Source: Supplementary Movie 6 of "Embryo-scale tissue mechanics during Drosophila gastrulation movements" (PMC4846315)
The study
The authors film whole living Drosophila embryos by multiview light-sheet microscopy (MuVi-SPIM) during early gastrulation, when the mesoderm on the ventral side is internalised, and ask how cells in the rest of the embryo behave meanwhile. They combine this with mutants, laser immobilisation of tissue and a computational model.

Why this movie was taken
It is part of the basic description of lateral cells in embryos that were not manipulated (the genotype is not given for this file; presumably wild type). One panel shows a surface view of an embryo with its long axis horizontal. Grey is a cell-outline signal, most likely the membrane marker Gap43::mCherry used for this analysis. The coloured overlays are not explained in the caption: red dots appear to mark individual tracked cells and yellow lines their tracks. There is no printed clock, scale bar or orientation label. The paper's data sets were taken about every 15-20 s; the interval here is not stated.

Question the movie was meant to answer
Do cells on the side of the embryo move during early gastrulation, and if so in which direction, and how do their positions compare with those of their neighbours over time?

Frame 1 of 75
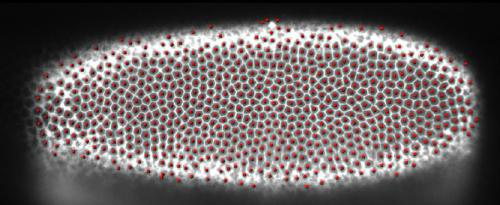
The embryo is a single layer of epithelial cells wrapped around yolk, and it is poised at or just before gastrulation. Each cell formed when membrane grew down between the cortical nuclei, and adherens junctions couple it to its neighbours, so a force generated in one region can be transmitted across the sheet. From other work, ventral mesoderm cells expressing Twist and Snail recruit myosin II to their apical surfaces, constrict and fold inward. The rest of the epithelium must then move, stretch or rearrange to cover the space they leave. Lateral cells, which make up most of this view, lie between the contracting ventral cells and the dorsal tissue, so tracking them asks whether they shift, in which direction, and whether neighbours travel together.

For now the sheet looks uniform: the membrane signal, probably Gap43::mCherry, outlines closely packed, mostly five- to seven-sided cells of similar apical size, with no sustained stretching along either body axis. No ventral, cephalic or other fold is evident, although a fold beginning at the steeply curved margins, where outlines blur, could be missed. Nearly every resolvable cell carries a tracking mark but no path yet, so this frame sets the starting positions, and motion cannot yet be judged.

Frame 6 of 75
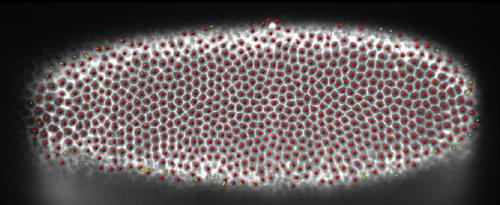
The lateral epithelium is still essentially at rest. Interior cells keep the same neighbours and similar apical areas, their small position changes do not add up to a coherent flow toward either long edge, and almost none has drawn out a visible path. No cell row has stretched, and no fold or neighbour exchange can be made out. Any force from the ventral cells has therefore not yet moved this tissue measurably. Either the mesoderm has not begun strong constriction, or early pulses are being absorbed by the nearest cells; this view cannot separate the two because the ventral cells are not clearly in sight.

The short track marks that appear are almost all at the poles and curved margins, often without a current cell mark. There the outlines blur, so they probably record tracks that jittered or were lost rather than cells migrating. This quiet interval gives a baseline against which later directed displacement can be judged.

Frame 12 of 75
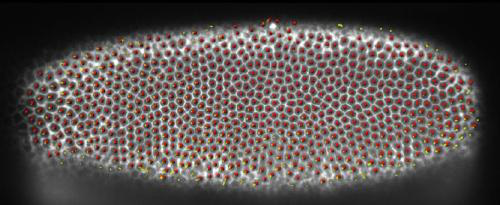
The epithelium has begun to move, but unevenly. Cells at the pole on the left shift together away from that tip, by about a third of a cell diameter, and cells that were hidden around the pole come into view behind them. Rows further along and the lower flank share this drift along the body axis, while cells in the upper middle barely leave their starting points. The displacement builds gradually and persists, unlike the earlier marginal jitter.

Polar cells keep recognisable neighbours and show no obvious sustained stretching, so the sheet is being carried or gently sheared rather than rearranging by intercalation. Adherens junctions and the shared yolk probably let a distant force shift whole groups of cells this way.

The source remains open. Early mesoderm contraction could contribute, but the clearest motion runs along the body axis, not consistently toward one long edge, and no furrow is visible. Yolk flow or a slight shift of the embryo within its envelope is an equally plausible cause. Ventralward movement is therefore not yet established.

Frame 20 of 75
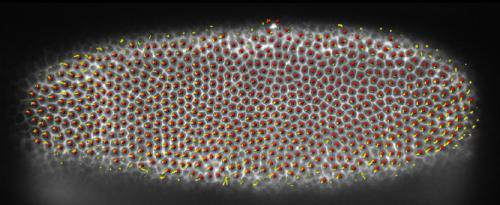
The epithelium is now deforming at both ends. At the pole on the left, cells keep moving inward from the tip, now by over half a cell diameter since the start. At the opposite pole, cells of the lower flank move by a similar amount toward their own tip and obliquely toward the upper edge. Upper-middle cells stay almost still. Both ends therefore drift the same way along the body axis, away from the pole on the left. Neighbouring cells share similar paths and keep their packing, so the junction-coupled sheet is moving as patches rather than by neighbour exchange.

A uniform shift of the embryo would displace every cell alike, and a simple roll would move the middle most, so neither fits well by itself. Yolk flow or early forces from outside this view probably contribute. Coordinated ventral movement is still not shown: no furrow is visible, and many marks left on the upper right rim are tracks that ended there.

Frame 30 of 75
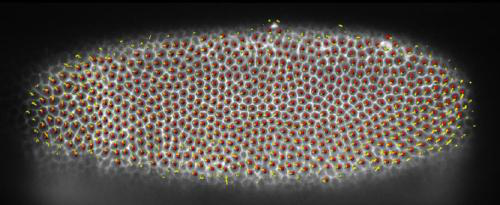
The sheet is starting to move more widely. Upper-middle cells, nearly still before, and cells of the upper posterior half now shift toward the upper edge by about a sixth of a cell diameter, leaving short paths below them. The lower flank continues along the body axis toward the pole on the right, by up to a third of a cell diameter. Interior neighbours keep their packing and similar apical areas, so the junction-coupled tissue is still carried in patches, without evident intercalation.

Cells near the pole on the left still move slightly inward and now toward the lower edge, while a band of cells behind them looks smaller and more crowded. Inward-moving polar tissue may be compressing there. The cell-less path fragments left at both tips are mostly tracks lost where outlines blur, because they lie farther from the surviving marks than the cells have moved.

A pull toward the upper edge need not be mesodermal. In other embryos, lateral tissue drifts dorsally well before the ventral furrow forms, linked to stronger basal myosin on the dorsal side [PMC5843464]. This motion would fit that if the upper edge is dorsal, but orientation is not yet shown and no furrow is visible.

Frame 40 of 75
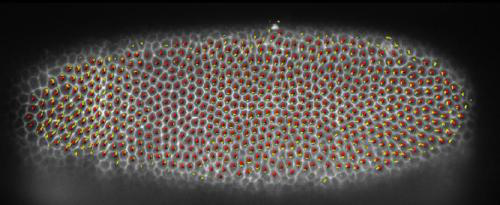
The epithelium is still shifting as coherent patches, and the pattern has reorganised. Cells near the pole on the left have reversed: they now move together toward the tip and lower edge by about half a cell diameter, drawing the longest paths in the embryo. Just behind them, crowded cells align their membranes across the body axis from about frame 34, forming a bright band that could be the first sign of the cephalic furrow. Some cells on the polar side of the band slant obliquely, consistent with shear beside it.

Further along, a narrow left-central zone is nearly still. Middle trunk cells move slightly toward the upper edge, and cells near the opposite pole move slightly toward their own tip. Packing holds throughout and no intercalation is evident, so junctions are keeping neighbours together.

The two ends moving apart argues against uniform flow toward one long edge or a simple shift of the embryo. Narrowing of the band and yolk flow could both contribute. No deep fold is visible, so mesoderm pull remains unproven.

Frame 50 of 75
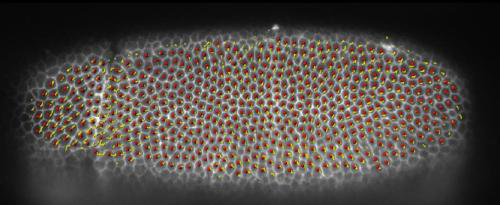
The embryo is folding its cephalic furrow, which identifies the pole on the left as the head. The band of crowded, aligned cells behind it narrows into a transverse crease that is sharpest around frames 47-48. By frame 50 its bright line is more broken and a dark notch cuts the upper margin, probably because initiator cells are sinking below the surface. From other work, these cells shorten by lateral myosin contraction and pull their neighbours in [PMC12527948]. Trunk cells just behind the crease move headward by about a third to nearly half a cell diameter, consistent with tissue feeding into the fold from that side. Head cells look larger and some are obliquely stretched, and they are not yet moving into it.

The crease slants with its lower end nearer the head. In the same study's unrolled whole-embryo view, the ventral end of this furrow is the more anterior one, so the lower edge here is probably ventral.

Trunk cells therefore drift dorsally, by about a third of a cell diameter until frame 48, with neighbours staying together. This matches the dorsal flow that precedes the ventral furrow in other embryos [PMC5843464]. After frame 48 the drift stops and the lower rows begin to turn ventrally.

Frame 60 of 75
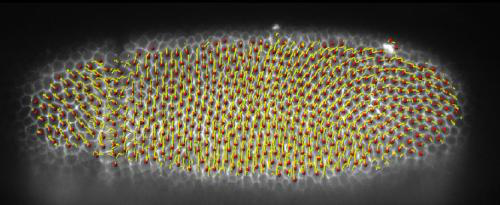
The lateral epithelium now flows strongly across the body axis toward the lower, probably ventral, edge. The turn is slow at first; speed then rises from about frame 51 to a steady quarter of a cell diameter per frame by about frame 57. Trunk cells have moved about one and a half to two cell diameters ventrally by frame 60, and several paths hook where the earlier dorsal drift reversed.

Neighbours descend together, but the lower rows travel farther, and the lower half of the flank lengthens by about a tenth dorsoventrally while the upper half hardly stretches. Such a gradient is expected if mesoderm internalisation pulls from the ventral side through the adherens junctions, though the ventral furrow itself is out of view.

Upper posterior cells move headward by nearly a cell diameter, and paths curve from there down into the ventral flow around a slower patch near the pole. This resembles the posterior vortex known from germband extension [PMC5843464], although the trunk's ventral sink could also draw these cells in.

Head cells have reversed and slide backward and ventrally, so both sides now approach the cephalic furrow. Its bright line fades into a ragged band by frame 60, probably as its cells sink deeper.

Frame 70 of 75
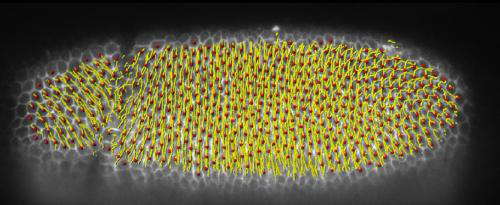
The lateral ectoderm is being drawn ventrally over its whole width, most likely because the mesoderm is still internalising out of view and pulling through the junctions. Trunk cells move a further two to two and a half cell diameters or slightly more in these ten frames, making about four since frame 50. Upper and lower rows now move at nearly the same speed, so the flank travels like a block, although the lower rows keep the lead they gained earlier. Paths stay parallel and nearly all trunk neighbours remain together. From the authors' other work, lateral cells move as a compact cohort and the stretch falls mainly on dorsal cells.

The cephalic furrow adds a second sink. Head cells slide obliquely backward and ventrally by up to about two cell diameters, while trunk cells just behind it slant forward and ventrally. Tracks break up between them, the upper notch deepens, and pathless cells enter view at the head tip, consistent with cells sinking into the fold.

Posterior cells keep their curved paths, but the headward motion of the upper ones gives way to ventral motion, and the formerly slow lower patch now moves ventrally and toward the posterior pole. The latter direction fits early germband extension joining the ventral pull, though this view cannot separate the two.

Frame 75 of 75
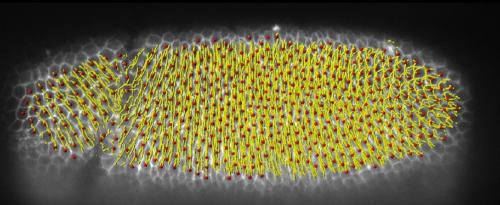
The lateral ectoderm is still moving ventrally as a connected sheet, with little neighbour exchange and no slowing. Trunk cells advance another cell diameter or slightly more in five frames, the same quarter of a diameter per frame as before, so the ventral pull shows no sign of waning. Overall, lateral cells first drifted slightly dorsally, then moved ventrally together by about five cell diameters, as expected if they fill the space left by mesoderm. Whether they are only pulled or also push cannot be seen here; in other work, the ectoderm shows compression that may help the mesoderm fold [PMC9081377]. The ventral furrow is never seen, so the cause remains inferred.

The cephalic furrow continues to take in surface. Its bright lower streak fades, the dark ventral notch sharpens, and tracks in the band stay broken, while head cells keep sliding obliquely backward and pathless cells emerge at the head tip.

Posterior cells depart most from the common motion. Upper ones, which had moved headward, have turned back toward the posterior pole as well as ventrally. Lower ones move as fast toward the pole as ventrally, and cells at the tip head almost straight for it. Their kinked paths record this reversal. Germband extension, helped by posterior midgut invagination, is the likely cause, although the midgut itself is not visible.

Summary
The Drosophila embryo at this stage is one epithelial sheet around yolk, with adherens junctions that let a pull in one region move cells elsewhere. Through about frame 48, lateral cells stayed within roughly a cell diameter of their starting points. Head-end cells first moved inward from their tip, then reversed toward it after about frame 30, while middle and upper posterior trunk cells drifted slightly dorsally. Cells behind the head aligned from about frame 34 and folded into the cephalic furrow, sharpest near 47-48, which then sank into a notch. Trunk cells turned ventrally after frame 48, accelerated from about 51 to 57, and then held about a quarter of a cell diameter per frame to the end. They had moved one and a half to two cell diameters by frame 60, about four by 70 and about five by 75. Posterior cells circled headward, ventrally, then toward the posterior pole. Mesoderm internalisation pulling through the junctions is the likeliest driver, but the ventral furrow never came into view. Without a clock, only frame numbers are available.

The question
The movie answers partly. Lateral cells clearly move: they shift only slightly until frame 48, then strongly across the body axis to frame 75, without slowing. The direction is nearly uniform in the mid trunk, slants forward just behind the cephalic furrow, is oblique backward in the head, and turns posteriorly near the posterior pole. Calling it ventral is an inference, supported by the slant of the cephalic furrow and by another movie of the study in which lateral cells stream toward the visible ventral furrow. Neighbours travel together: about 95% of trunk neighbour pairs persist over ten frames even late on. Lower rows moved first, gaining roughly half to one cell diameter and stretching that half of the flank by about a tenth; after frame 60 all trunk rows moved at similar speed, like a block. The cause, and any stretch in dorsal cells, cannot be judged here.

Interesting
First, trunk cells drifted dorsally by up to about half a cell diameter before reversing at frame 48. Other embryos show a dorsal flow before the ventral furrow, linked to stronger basal myosin dorsally [PMC5843464]. I am confident of the reversal and moderately sure of this match; a small roll of the embryo could add to it. Imaging both flanks together with basal myosin would separate them.

Second, the cephalic furrow seems to act as a second sink. Trunk cells feed it first, and head cells join only after frame 50. It may compete with the mesoderm for surface. I am fairly confident of the convergence. Comparing flows in *eve* or *btd* mutants, which lack this furrow, would test its influence.

Third, posterior cells moved headward on the upper side, then ventrally, then back toward the pole by frames 70-75. The ventral pull probably gives way there to germband extension and posterior midgut forces. I am confident of the directions but not of the causes. Flow maps from *torso-like* and *twist snail* mutants could separate these contributions.

